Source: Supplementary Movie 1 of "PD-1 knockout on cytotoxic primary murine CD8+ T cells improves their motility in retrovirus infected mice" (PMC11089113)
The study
The authors use CRISPR/Cas9 to knock out the PD-1 gene (PDCD1) in naive mouse CD8+ T cells that carry a Friend retrovirus-specific T cell receptor and express tdTomato. They transfer 1,000 edited cells into mice about 4 h after infection with Friend virus, and study the movement and function of the resulting cytotoxic T lymphocytes (CTLs) in the living host.

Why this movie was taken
It is the representative example for the PD-1-knockout group, 14 days after infection. Intravital two-photon microscopy of the tibial bone marrow; single panel, opening with a title card. Cyan: tdTomato+ PD-1-knockout CTLs. Yellow outlines: spots placed automatically by IMARIS software. Yellow lines: "dragon tail" tracks showing the past 5 min of each cell's path. The outlines and lines are overlays, not fluorescence. Z-stacks were taken once a minute or faster, for up to 30 min; the printed clock reads 29 min in the last frame. Scale bar 100 µm. No control cells are shown in this movie.

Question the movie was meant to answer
How do individual PD-1-knockout CTLs move in the bone marrow of infected mice, in speed, changes of speed and straightness of path?

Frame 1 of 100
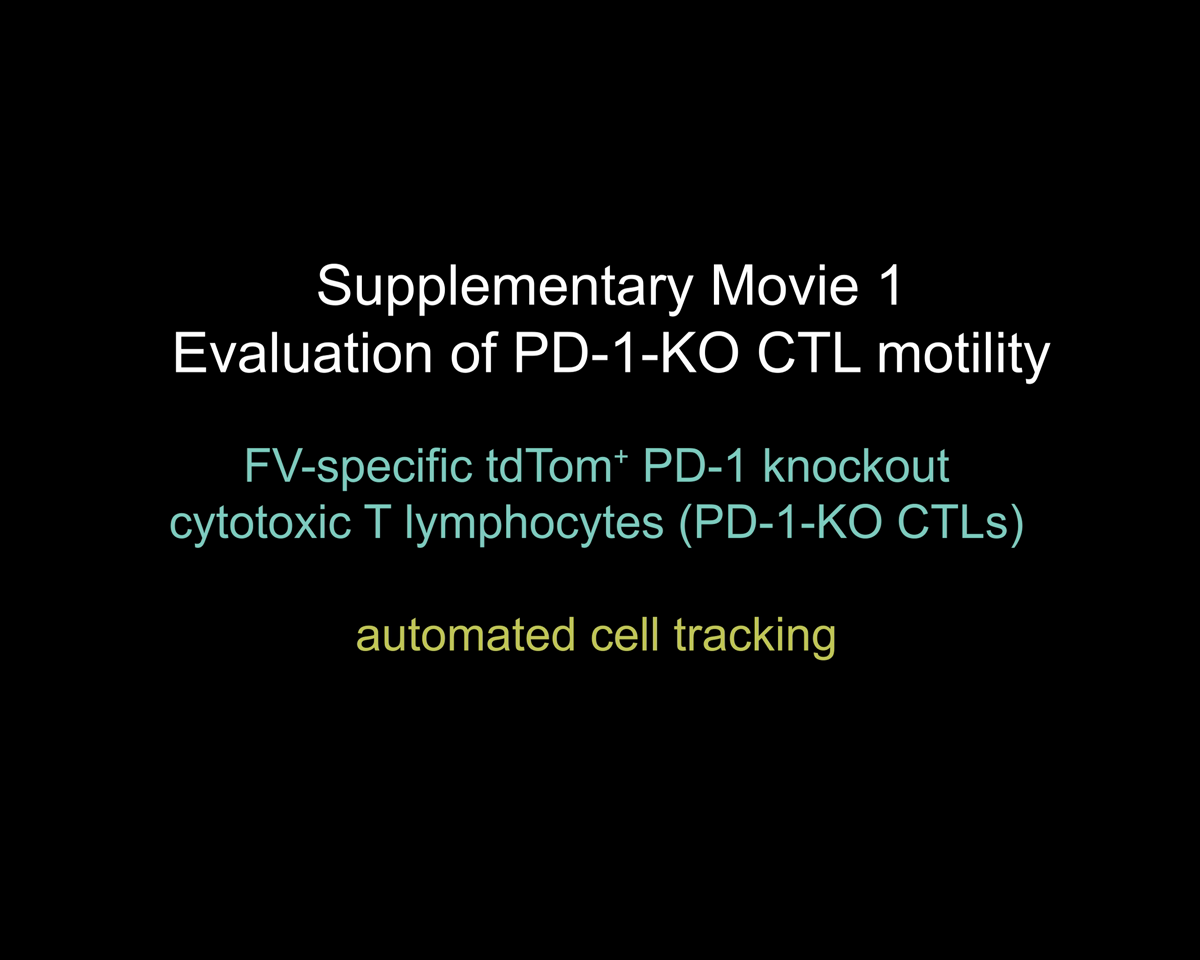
The system is a virus-specific CD8+ T cell population patrolling the tibial bone marrow of a mouse 14 days after Friend virus infection. Friend virus infects erythroid precursors and other blood-forming cells, so the marrow is both a site of infection and a place where effector T cells gather. A CTL crawls there by pushing out an actin-rich front and squeezing its rear with myosin, steered by chemokines, adhesion molecules and the packed stroma. When its receptor binds viral peptide on MHC class I, calcium signalling normally slows or stops it so that it can form a synapse and kill. PD-1, induced by repeated antigen stimulation, recruits the phosphatase SHP-2 and dampens receptor and CD28 signalling. These CTLs lack the PD-1 gene, so that brake should be missing. In other models PD-1 has been reported either to weaken the stop signal or to hold T cells in place, so the direction of any effect on motility is open.

No cells are visible yet: the title card only names tdTomato+ PD-1-knockout CTLs and automated tracking, so their state is still unknown. Their tracks can show speed, pausing and straightness, but without control cells here they cannot show what PD-1 loss changes.

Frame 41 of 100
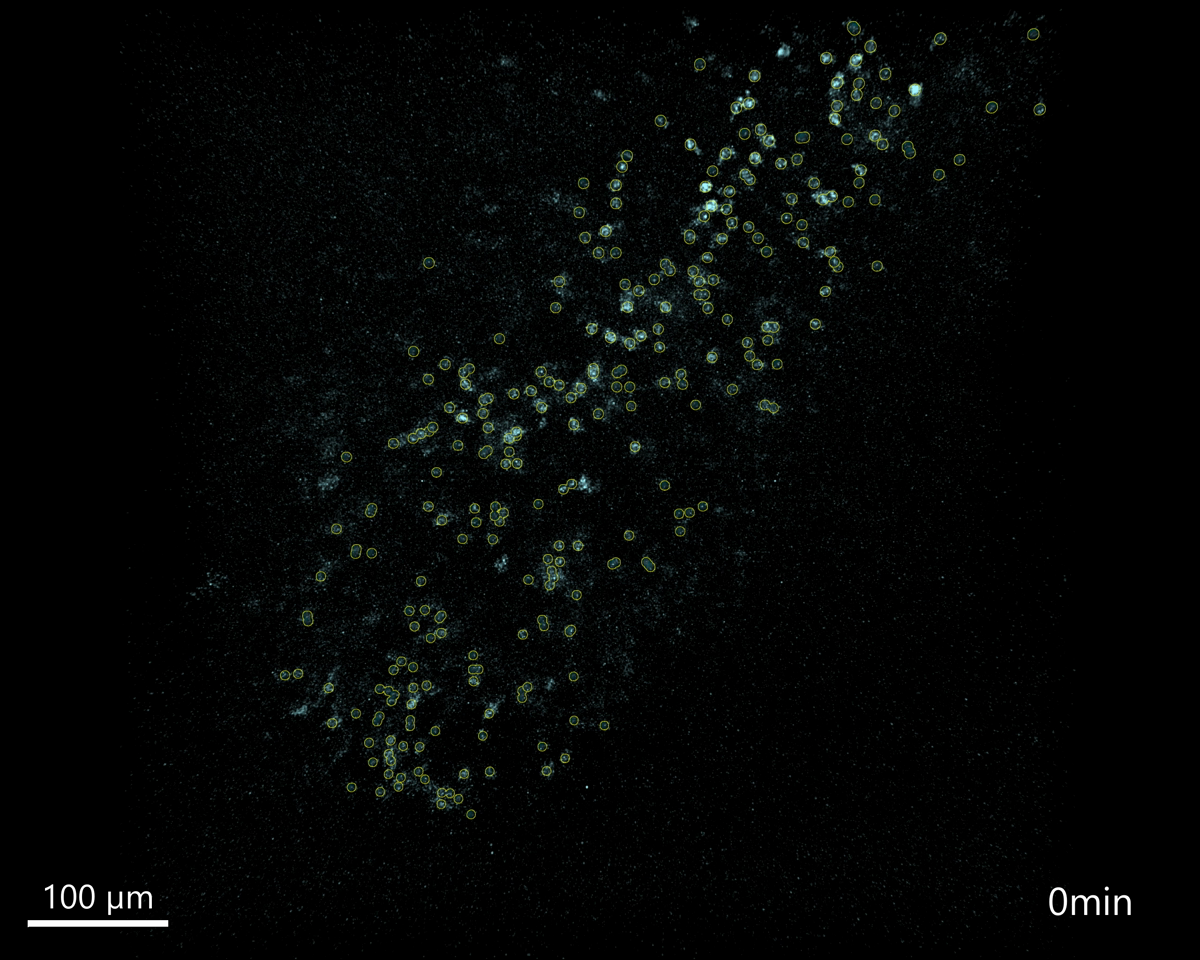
The PD-1-knockout CTLs have populated this stretch of marrow densely by day 14. About 230 tracking spots mark tdTomato+ signal along an oblique band roughly 700 µm long, and most sit on signal well above their surroundings. Only 1,000 cells were transferred into the whole mouse, so their descendants must have divided many times, most likely driven by viral peptide, and then homed to or multiplied in the marrow. In the same model, 1,000 unedited virus-specific T cells grew to about 500,000 by day 10 (PMC10371334), so such numbers do not need PD-1 loss, and how much it added cannot be judged here.

The band probably follows the marrow space that the laser can reach, with bone or poorly imaged tissue on either side. Within it, the CTLs are unevenly spread, with tight groups and sparser areas. Groups could form around infected cells, along vessels or by local division, but cells stacked at different depths would also look grouped in projection. A few bright patches carry no spot, so spot number only approximates cell number.

The clock reads 0 min and no tracks exist yet, so crawling and arrested cells cannot be told apart.

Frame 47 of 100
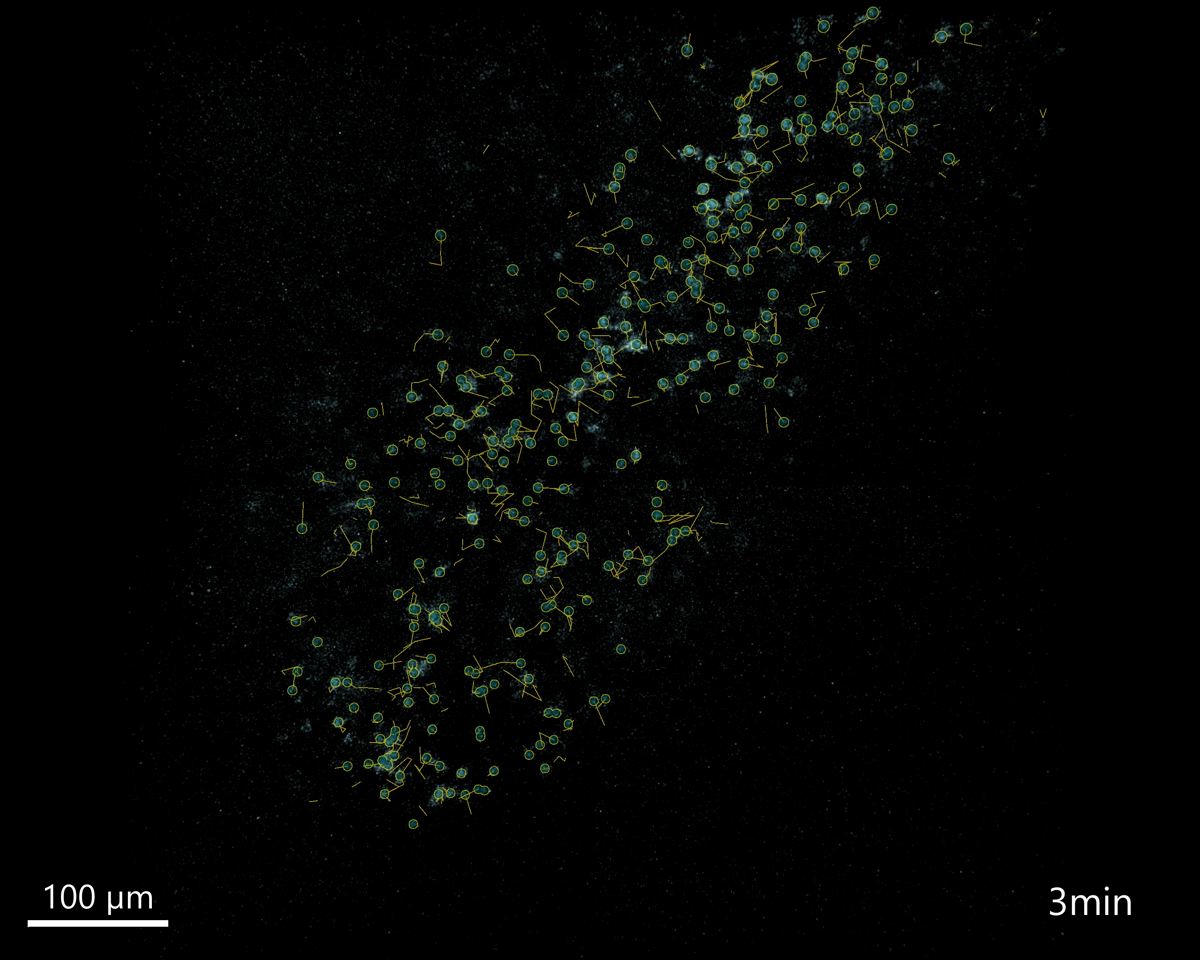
Many of the PD-1-knockout CTLs appear to be crawling, while a few stay in place. Within 3 min, tails of roughly 10-30 µm have formed throughout the marrow. The typical linked cell moves about 5 µm in a minute, a moderate pace for amoeboid T cell migration. An isolated cell at the edge of the band is now about 20 µm from its start, roughly 7 µm/min net, and its bent path makes its actual crawling speed nearer 10 µm/min. Neighbours head in different directions and many paths bend sharply, which suggests local search, with cells reorienting around stroma and other blood cells, rather than a shared chemokine pull.

A few bright cells, including one in the dense upper group, remain within about a cell diameter of where they started, and the average displacement of all linked cells is near zero. Whole-tissue drift therefore cannot explain the tails. The held cells may be engaging antigen, so losing PD-1 has not set every CTL moving, but adhesion or poor health could also hold them, and no target is labelled.

With spots this crowded, some kinks are probably linking errors, and tails without a spot may be cells that left the imaged depth or were lost by the tracker.

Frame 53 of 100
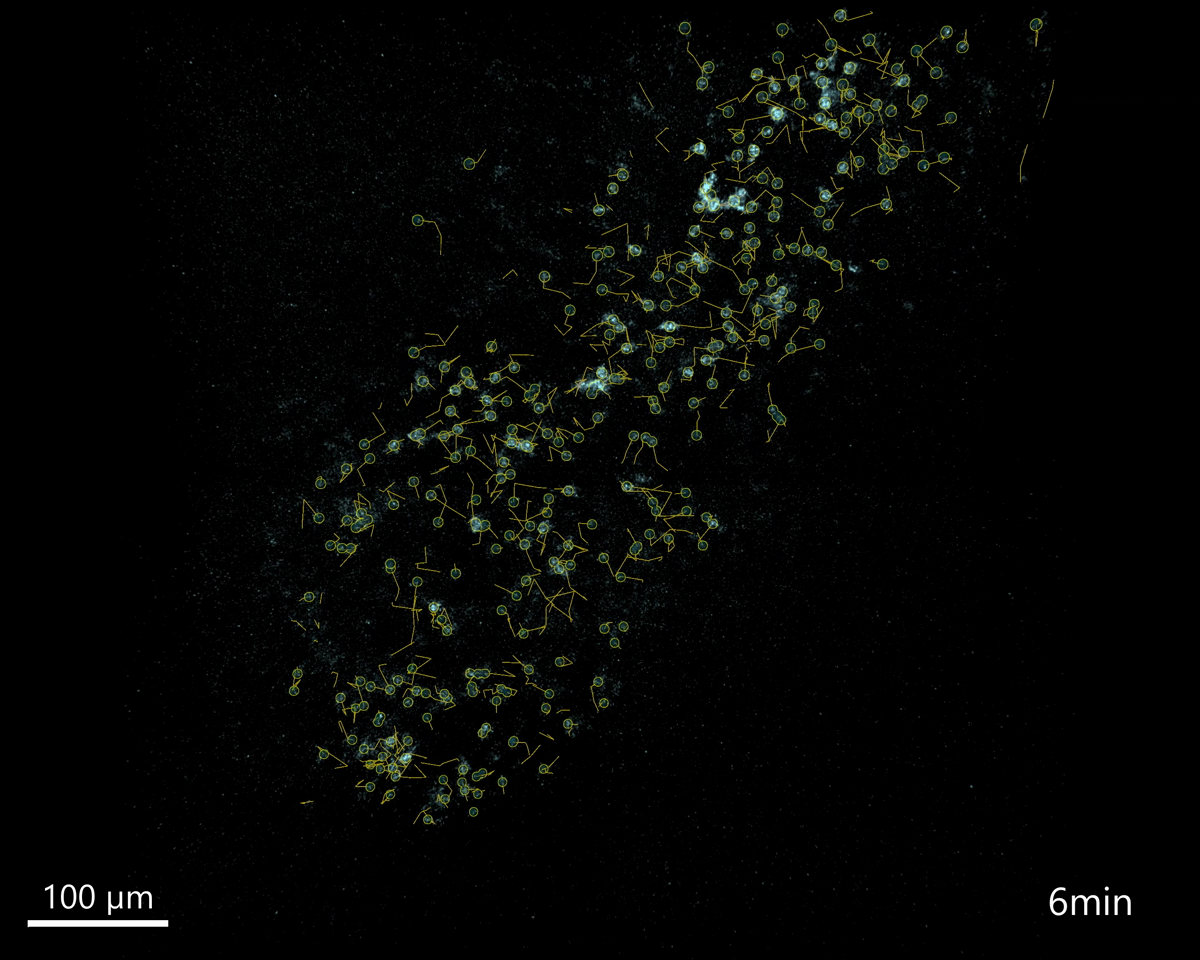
The PD-1-knockout CTLs keep searching locally, with movers and near-stationary cells side by side. The isolated edge cell has turned and gone about 20 µm further in 3 min, still about 7 µm/min. Its spot dropped out at 4 min and then returned, so at least some tails without spots are brief tracking gaps. Many tails, now spanning the full 5 min, zigzag with little net gain. One bright cell in the upper group remains within about a cell diameter of its starting position, consistent with antigen engagement or adhesion.

Around that cell, an intensely tdTomato+ cluster about 40 µm across stands out at 4 min and then rearranges in place. Bright bodies already crowded this spot in the first two minutes, and the markers partly mask signal at 2 and 3 min, so the crowd grew rather than appeared from nothing. The rise is too fast for new tdTomato expression or proliferation, so probably cells entered the imaged depth or moved in. It could be CTLs gathered around an infected cell, or phagocytes holding tdTomato+ debris. Much of it carries no spot, so tracking probably undersamples any crowded, slow CTLs there.

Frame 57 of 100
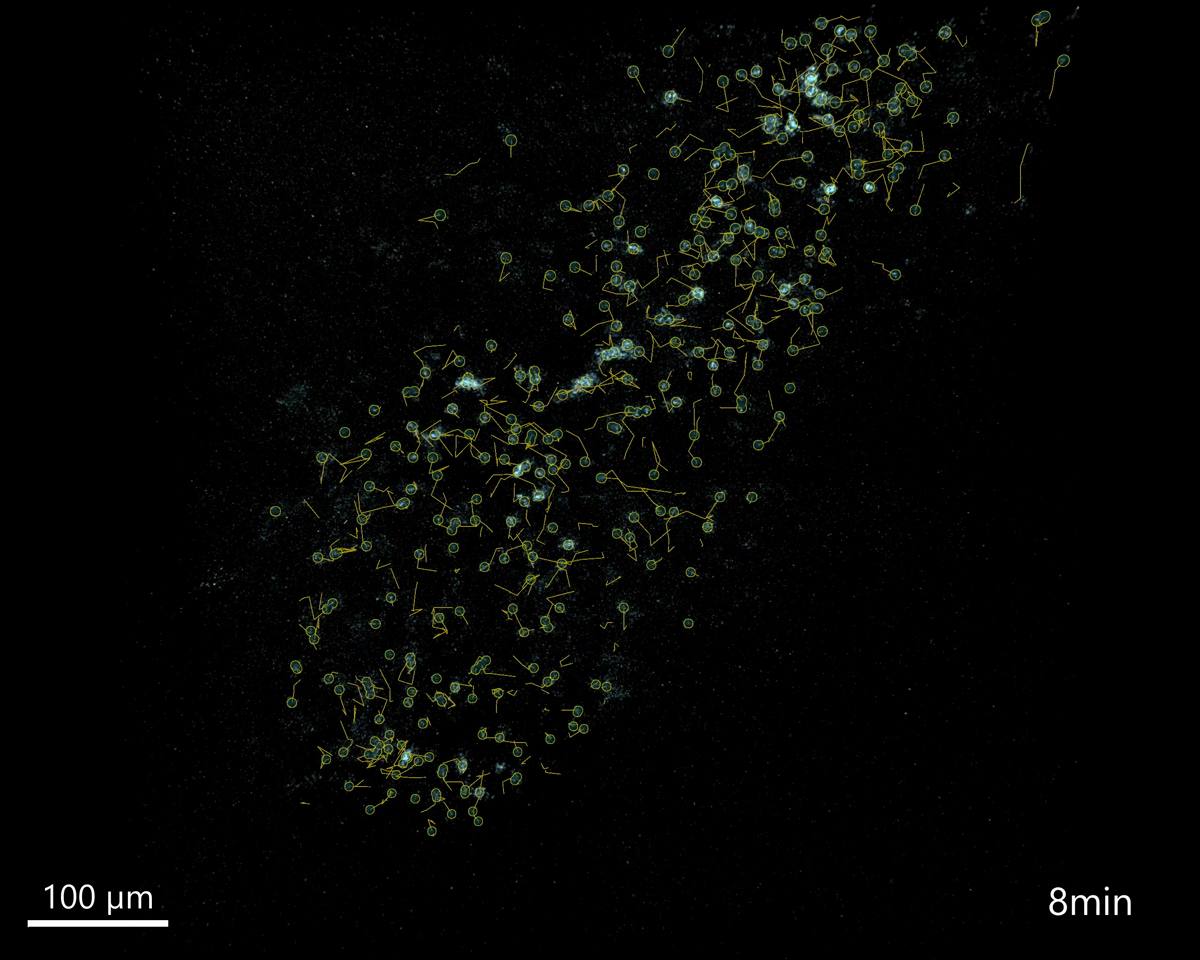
The PD-1-knockout CTLs still mix roaming with confinement. At the sparse upper end of the band, two cells travel fairly straight but in opposite directions, each about 40 µm, one at roughly 9 µm/min and the other, last seen at 7 min, at roughly 13 µm/min. They may be following a vessel or bone surface, but a shared chemokine pull would not send them opposite ways. The edge cell followed earlier appears to reverse, covering about 16 µm between 6 and 8 min, though a tracking gap at 7 min makes that link less certain.

The intensely tdTomato+ cluster in the upper group shifts by about 20 µm by 7 min and is gone by 8 min, which suggests dispersal or exit from the imaged depth. It leaves behind one compact cell that has kept within about 5 µm since the start, so the crowd came and went while that cell held. This fits firm adhesion or antigen engagement, but nothing here shows killing. At the band's waist, tdTomato+ signal persists as a chain about 60 µm long, possibly CTLs lined along a vessel.

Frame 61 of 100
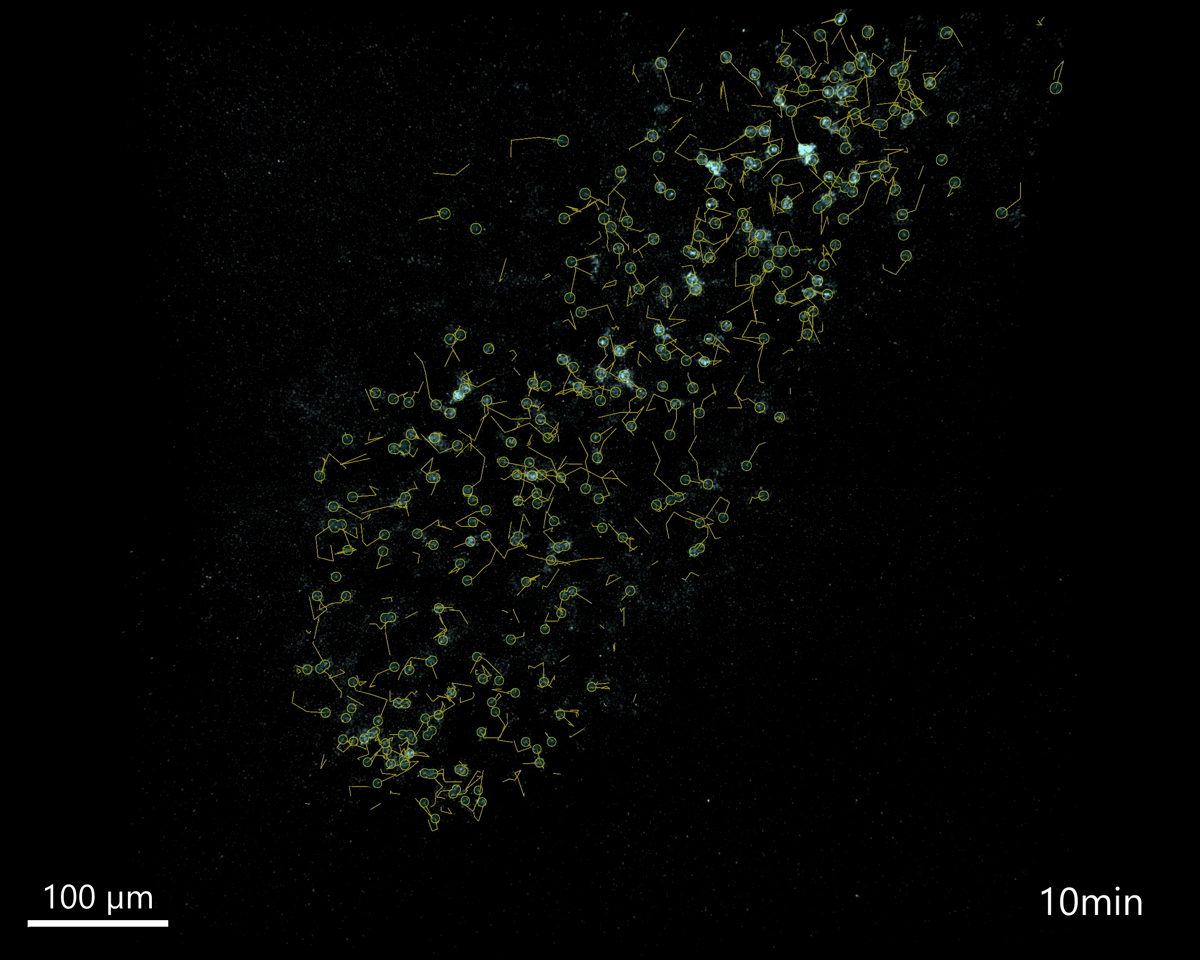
The PD-1-knockout CTLs continue to alternate runs with turns, and speed varies widely between neighbours. Outside the band's upper flank, one isolated cell makes a sharp turn, then covers about 37 µm from 8 to 10 min, near 18 µm/min. Another, roughly 70 µm away, moves only about 5 µm. That is fast but plausible for an amoeboid T cell, and the open setting makes a linking error less likely.

The two cells that had run straight in opposite directions now appear to turn, one doubling back about 20 µm, which weakens the idea that they follow a fixed vessel or bone track.

The tdTomato+ chain at the waist breaks into separately tracked cells by 10 min, so it was probably a transient crowd, or cells overlapping in depth, rather than a stable vessel-lined row. By contrast, a bright cell or small cluster beside it changes outline but shifts only about 10 µm, consistent with adhesion or antigen engagement. No killing can be identified.

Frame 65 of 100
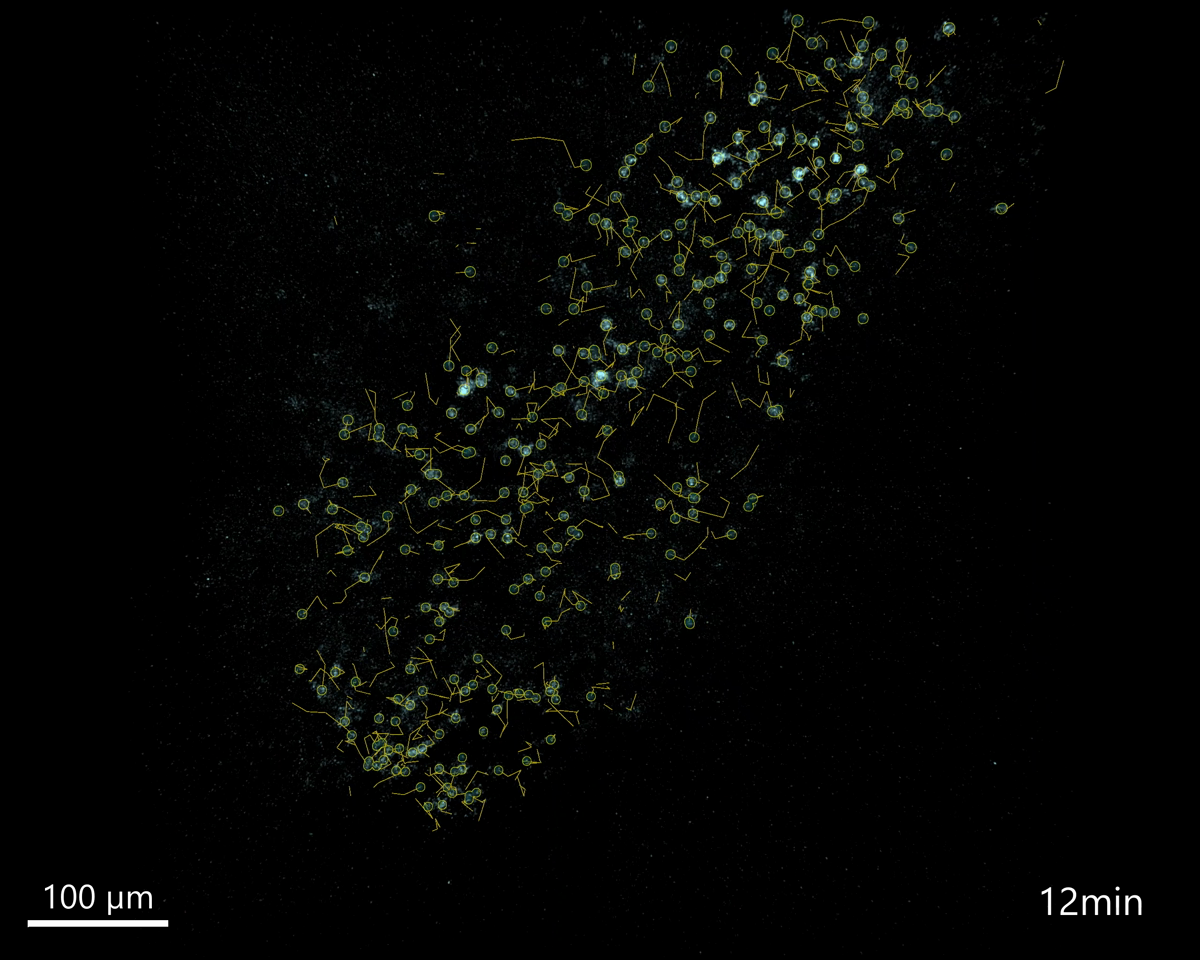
The PD-1-knockout CTLs keep searching with stop-and-go motility, and one cell now shows the speed change directly. The isolated fast cell outside the band's upper flank turns sharply and covers about 21 µm from 10 to 11 min, then only about 9 µm in the next minute. Varied speed therefore occurs within a single cell as well as between neighbours. Slowing could reflect receptor signalling, a tight passage or the reorganisation of its front during a turn; movement in depth would also be missed here.

Confinement also continues. The bright cell at the band's left flank stays within roughly 5 µm over these 2 min, and one in the upper group within about 10 µm, consistent with adhesion or antigen engagement. Nearby, a large tdTomato+ patch shrinks into a compact signal about 15 µm away. At the waist, a patch enlarges and then contracts, while a separate compact cell about 20 µm from it holds within about 4 µm from 10 to 12 min. The patches are probably loose crowds or depth overlap, and their brief flares are not evidence of killing.

